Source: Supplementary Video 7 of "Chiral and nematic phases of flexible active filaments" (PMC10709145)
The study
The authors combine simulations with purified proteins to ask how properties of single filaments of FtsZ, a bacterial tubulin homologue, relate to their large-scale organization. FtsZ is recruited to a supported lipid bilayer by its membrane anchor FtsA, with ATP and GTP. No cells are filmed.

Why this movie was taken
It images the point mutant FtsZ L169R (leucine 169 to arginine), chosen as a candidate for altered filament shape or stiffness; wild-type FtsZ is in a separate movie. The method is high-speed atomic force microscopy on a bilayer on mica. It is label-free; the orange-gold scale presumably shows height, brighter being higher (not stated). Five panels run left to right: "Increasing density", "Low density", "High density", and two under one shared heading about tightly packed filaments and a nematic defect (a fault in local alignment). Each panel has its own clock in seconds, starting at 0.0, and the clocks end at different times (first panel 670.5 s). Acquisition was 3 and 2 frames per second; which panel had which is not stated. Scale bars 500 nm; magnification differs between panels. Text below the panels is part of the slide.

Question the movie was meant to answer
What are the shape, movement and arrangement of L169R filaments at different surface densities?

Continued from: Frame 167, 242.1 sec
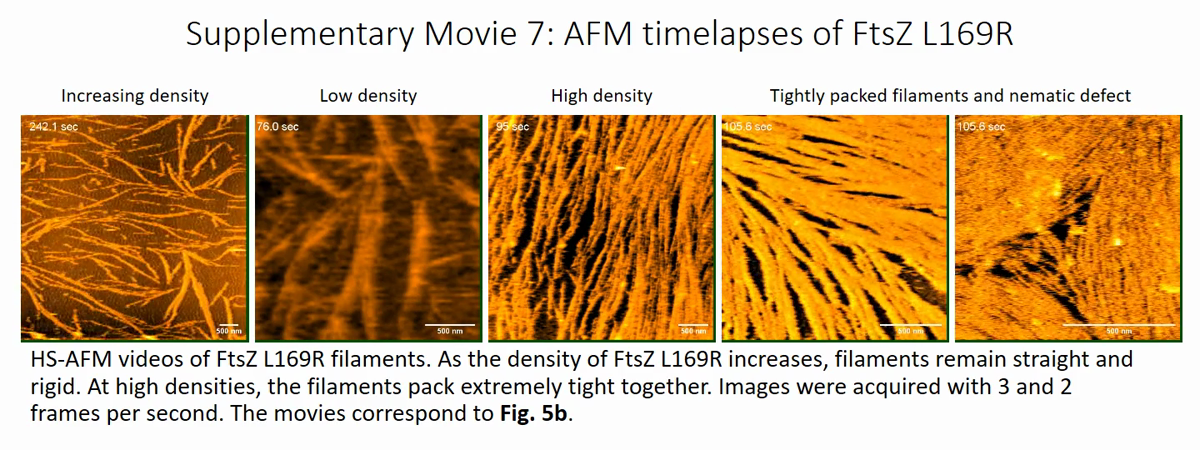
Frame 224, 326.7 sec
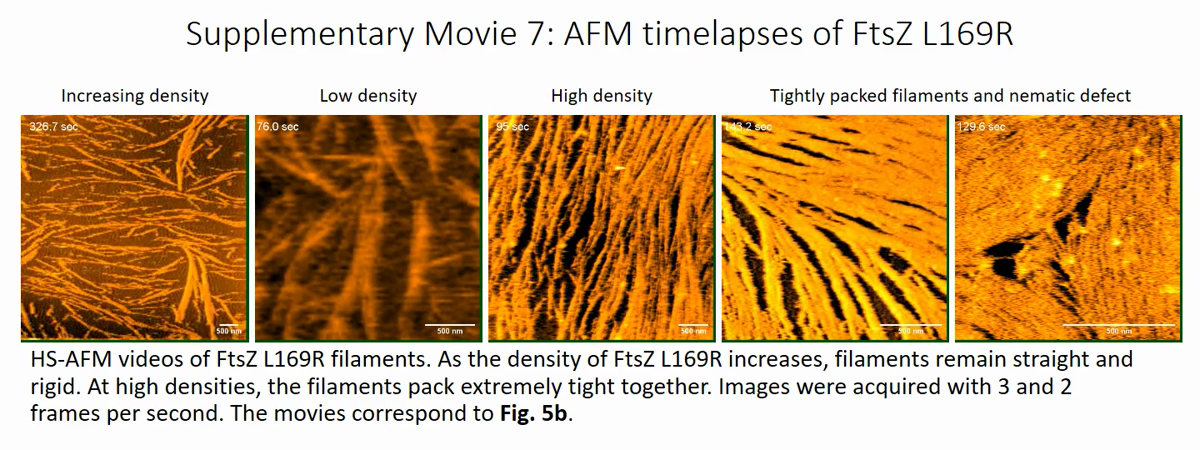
L169R filaments in the increasing-density field are sorted into two differently oriented populations. By 326.7 s most run in broad, shallow arcs with fewer open spaces between them. The steep filaments have stayed at the sites they held by about 84 s instead of turning to join the majority, and have thickened there into tapering bundles; the lower one is now nearly 0.3 µm wide, about twice a single filament's imaged width. New filaments probably land or grow alongside the old ones, and lateral attraction could hold them together; the bundles argue against order being only a scan-direction bias.

Around the presumed defect, open membrane moves onto one flank. By 109.6 s a new hole about 150 nm across opens there, crossed by a thin line, and by 118.4 s it is the largest opening, roughly 0.35 µm from the original upper hole, which shrinks as filaments fill it. Total open area changes little. Filaments around the original core keep their threefold pattern, so the free space has probably moved rather than the defect itself. This recording ends at 129.6 s, so its later stillness is not stability.

In the splayed layer, gaps line up into an almost continuous slit over 1 µm long by 118.4 s, then strands divide it by 124.8 s. A short, broad hole opens elsewhere by 143.2 s, while the fan holds, again showing local rearrangement within lasting order.

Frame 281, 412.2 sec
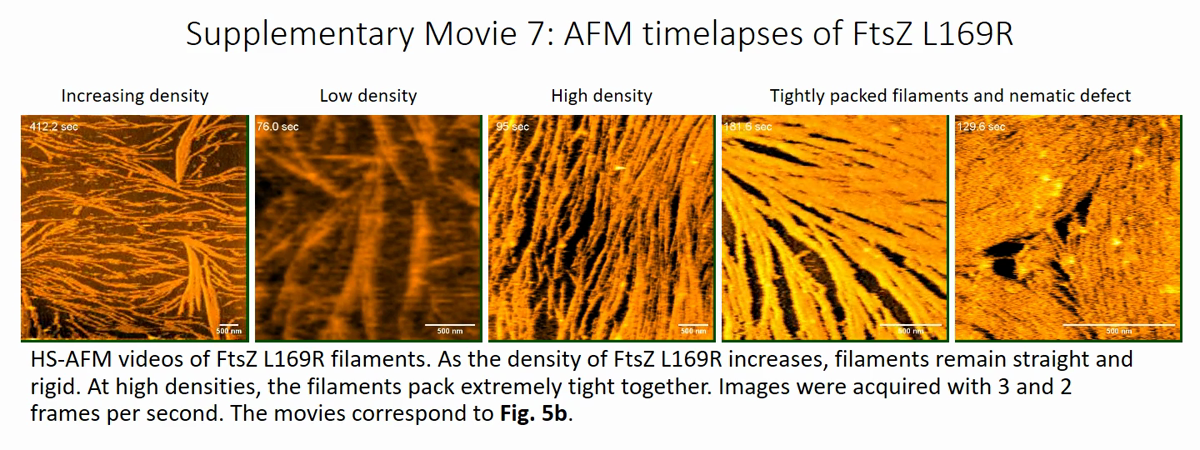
Splayed L169R filaments keep their fan while repeatedly pooling narrow slits into broader openings and dividing them again. Between 149.6 and 168.8 s one slit grows into a gap about 1 µm long and 200 nm wide; by 174.4 s it is narrower, with strands dividing its upper part, and another broad gap is clear nearby at 181.6 s. Short strands project into these gaps from their edges, so bundles probably shed, exchange or rebind filaments as well as shifting sideways. The broad gaps have a grainy, less dark floor, so "bare membrane" may be too strong: FtsA or short mobile FtsZ could remain there, although height tracking may contribute. In the denser sector, one slit persists from 156.0 s and lengthens to about 600 nm.

In the increasing-density field, filaments cover roughly a third more membrane than at 326.7 s, and both steep bundles persist. The lower one widens to about 0.4 µm and fans out more clearly. The two orientations have now coexisted for more than five minutes, probably because stiff, crowded bundles rotate only with difficulty and instead recruit parallel neighbours.

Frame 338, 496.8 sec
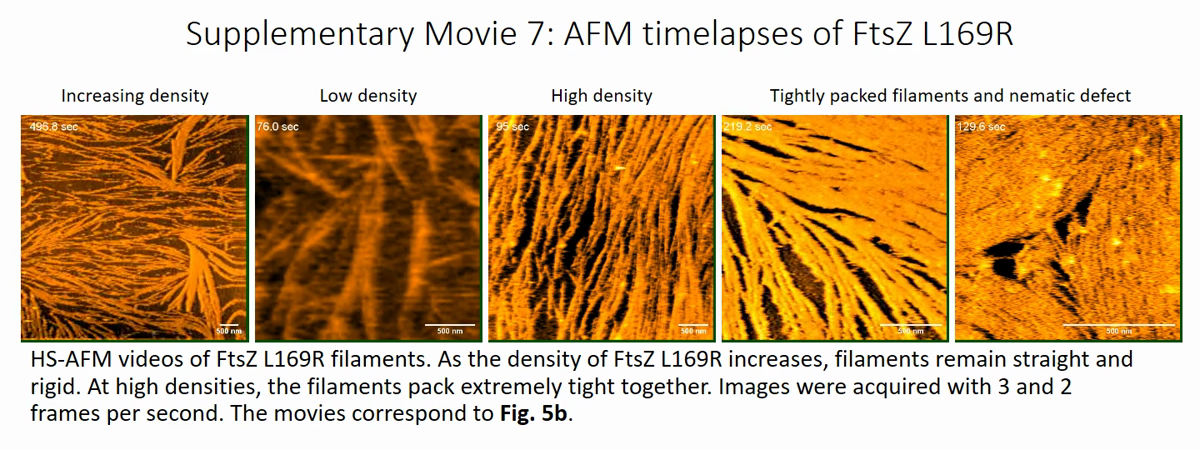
Splayed L169R filaments can hold one large opening in place for tens of seconds while smaller slits around it keep forming and closing. A gap near the middle of the fan spans about 1 µm by 188-194 s and remains, with changing outline, at 212.8 s; by 219.2 s bundles have closed its upper part, leaving roughly 0.6 µm. Bundles converging above the gap probably pinch it shut from its narrow end, through sideways shifts or added filaments. Its floor stays grainy and less dark than narrower slits, which again suggests that FtsA or short FtsZ remains there, unless height tracking is responsible.

By 217.6-219.2 s a curved slit about 0.7 µm long opens where the loose fan meets the denser sector, so filaments there bow around it while the overall splay holds.

In the increasing-density field, filaments keep filling the shallow arcs while the lower steep bundle widens to about 0.5 µm and spreads into a broom. More steep filaments gather at the opposite lower corner. The two main orientations have coexisted for nearly seven minutes without either absorbing the other. Beside the lower bundle, at the edge of the scan, short bundles arch tightly, with a radius of roughly 0.4 µm; image stretching at that edge may exaggerate the bend.

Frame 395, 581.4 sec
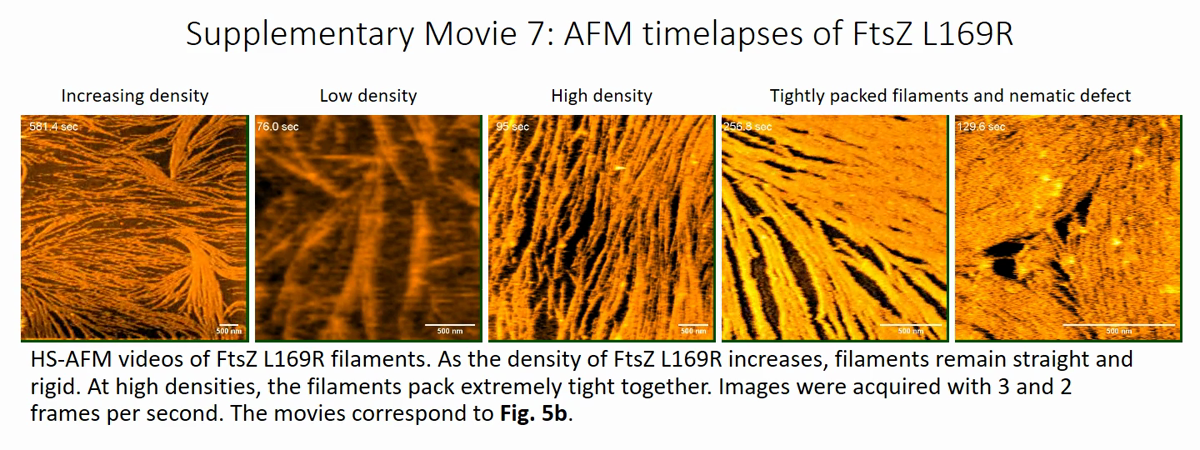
Splayed L169R filaments close and reopen membrane gaps in the same part of the fan, so loose packing is probably easier to maintain there. The central gap narrows at 224.8 s, is divided by thin strands at 231.2 s, reaches about 0.9 µm long and over 200 nm wide at 244.0-249.6 s, and narrows again by 256.8 s. Bundles on its sides probably shift as groups, with strands detaching or rebinding. Its floor looks grainy mainly when the gap is broad, which fits small mobile FtsZ or FtsA, but width-dependent tracking or image processing is equally possible.

The curved slit at the edge of the denser sector closes to short remnants by 231.2 s. Inside that sector, a slit of about 0.6 µm opens at 231.2-237.6 s and breaks up by 256.8 s, so even tight packing is remodelled without loss of direction.

In the increasing-density field, the lower steep bundle grows to nearly 0.7 µm across and its strands pack into a continuous sheet that fans into the neighbouring arcs. Filaments also fill the arcs, although open patches remain. Both orientations persist, so added filaments take the direction of those already beside them.

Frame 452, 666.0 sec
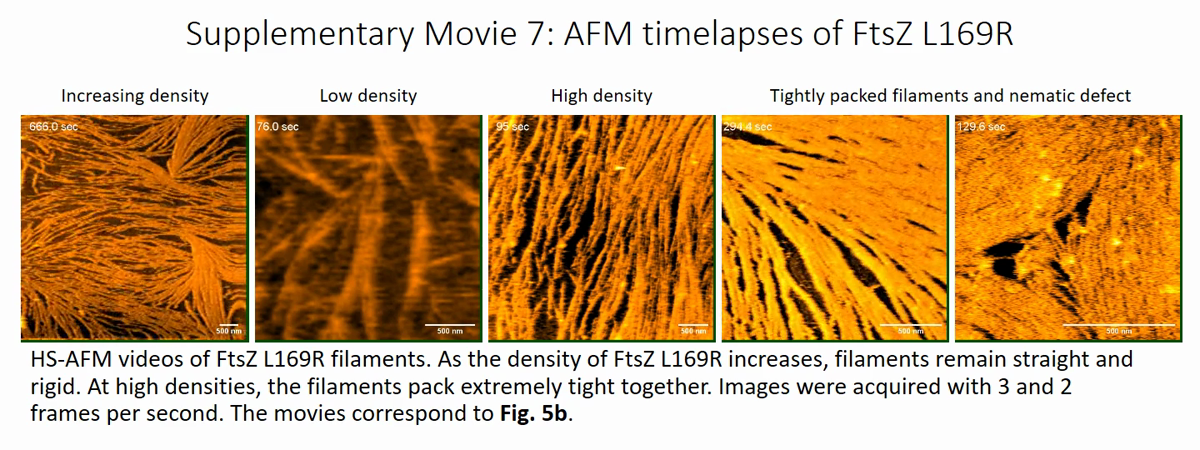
Splayed L169R filaments open membrane at one end of the fan while packing more tightly elsewhere, so free space is redistributed without loss of shared direction. Near the fan's narrow end, small changing slits give way by 275.2 s to an opening about 0.6 µm long, most of which persists to 294.4 s. Over the same period, filaments farther out on the loose side close several broad slits into thin seams, probably by shifting sideways as groups or by adding filaments. The central gap stays recognisable throughout but shortens to about 0.6 µm. In the neighbouring gap, strands cross obliquely by 294.4 s and divide it, probably peeling from one bundle and joining the next.

In the increasing-density field, filaments cover more than half the membrane by 666.0 s, although open patches remain. The lower steep bundle is now a dense fan well over 0.7 µm wide, and the upper one also splays. Crowding has therefore produced lasting, differently oriented domains that grow by adding parallel filaments. Most filaments bow over micrometres; the tight arches at the scan edge persist, but no closed ring is visible.

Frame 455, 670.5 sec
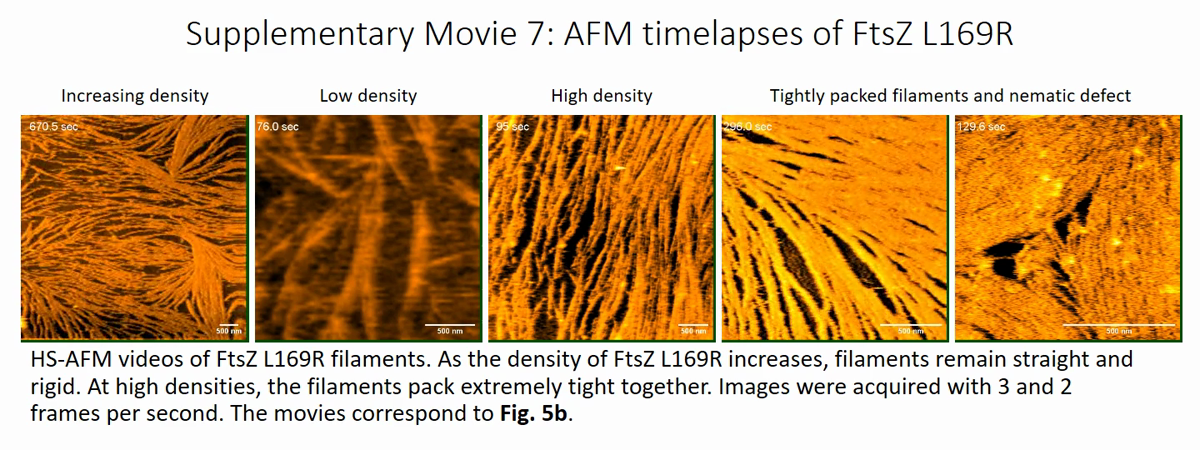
Splayed L169R filaments keep exchanging open space between neighbouring gaps to the end, on a scale of seconds. The strand dividing one gap at 294.4 s gives way by 295.2 s to ragged fragments, and by 296.0 s the two parts are nearly rejoined, so such bridges are weak and short-lived; the thin line still crossing lies along the scan direction and may be a filament caught moving. Next to it, the central gap widens while the gap beyond its forked bundle narrows, probably because that bundle shifts sideways as a unit. Near the fan's narrow end, the opening shortens from about 0.5 to 0.4 µm as filaments fill its outer part. The fan itself holds.

In the increasing-density field, the arcs and both steep bundles are unchanged over 4.5 s. Together, the recordings show stiff, mostly gently bowed filaments that crowd into lasting nematic domains without closing into rings, while contacts and gaps remain mobile. Subunit turnover was never resolved, so its share in this remodelling stays open.

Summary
FtsZ L169R polymerizes with GTP, and FtsA tethers the filaments to the bilayer, where they can shift, touch and crowd. In the increasing-density field, sparse, mostly straight filaments point in mixed directions at 0 s. Coverage rises from roughly an eighth of the membrane to more than half by 645 s. Filaments align locally by 162 s and form broad, shallow arcs by 242 s. Two steep filaments, each meeting a shallow one at its end by 52 s, stay where they are and thicken: the lower becomes a bundle about 0.3 µm wide by 327 s and a dense fan about 0.9 µm wide by 670.5 s. Crowding of stiff neighbours, perhaps helped by lateral attraction, probably drives this.

On their own clocks, low-density filaments gain neighbours and lie side by side (to 76 s). High-density bundles keep their course while gaps open and refill within seconds (to 95 s). The splayed layer keeps its fan to 296 s as slits merge and divide. Around the presumed defect, the opening spreads into three arms by 105.6 s, then its largest part moves to one flank by 118.4 s; the recording ends at 129.6 s. Order therefore outlasts individual contacts and gaps.

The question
The movie answers this partly. Shape and arrangement are clear: L169R filaments are mostly straight to gently bowed, and no closed ring is visible at any density shown. Tight arches, roughly 0.4 µm in radius, appear at one scan edge by 497 s, where image stretching may exaggerate them. Filaments go from mixed directions (0–84 s) through a weak shared bias (113–128 s) to arcs and bundles (242–670.5 s). Elsewhere they form parallel bundles (high density, 0–95 s), a splayed layer (0–296 s) and a threefold defect, around which direction turns as expected for −1/2 (36 and 105.6 s).

Movement is less clear. Filaments shift, reorient and separate, and one steep filament nearly doubles its length by end contact (78–84 s). Sliding, treadmilling, landing and detachment cannot be told apart, and whole-field scan shifts interfere (splayed layer at 0.8 s, high density at 62 and 68 s). Stiffness is inferred from shape. Wild type, in its own movie, looks wavier at low density, but scales differ, so the size of the mutation's effect cannot be judged.

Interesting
Two orientations coexist from about 84 to 670.5 s, and the steep bundles grow from filaments already in place. Early filaments may act as templates to which parallel neighbours add, and lateral attraction may stop them rotating. L169R filaments pair more in other work [PMC5508204]. Coexistence and thickening are clear; the cause is uncertain. Weakening lateral contacts, adding a second labelled batch late and rotating the scan axis would test it.

Open membrane persists at the defect but relocates by about 0.35 µm (105.6–118.4 s), with little change in total area and the threefold pattern kept. Stiff filaments may be unable to bend into a −1/2 core, leaving a void that can move along the domain boundaries. I am fairly confident of the geometry, less of the mechanism. Comparing flexible mutants and imaging single labelled subunits would test it.

Broad gaps in the splayed layer have grainy, less dark floors (181.6 and 296 s), and floors lighten with width above about 110 nm. A blunt tip should make narrow gaps look shallower, so it does not explain this. Mobile FtsA or short FtsZ could be present, but image flattening could do the same. Confidence is low. FtsA-only bilayers, raw height profiles and labelled FtsZ would test it.

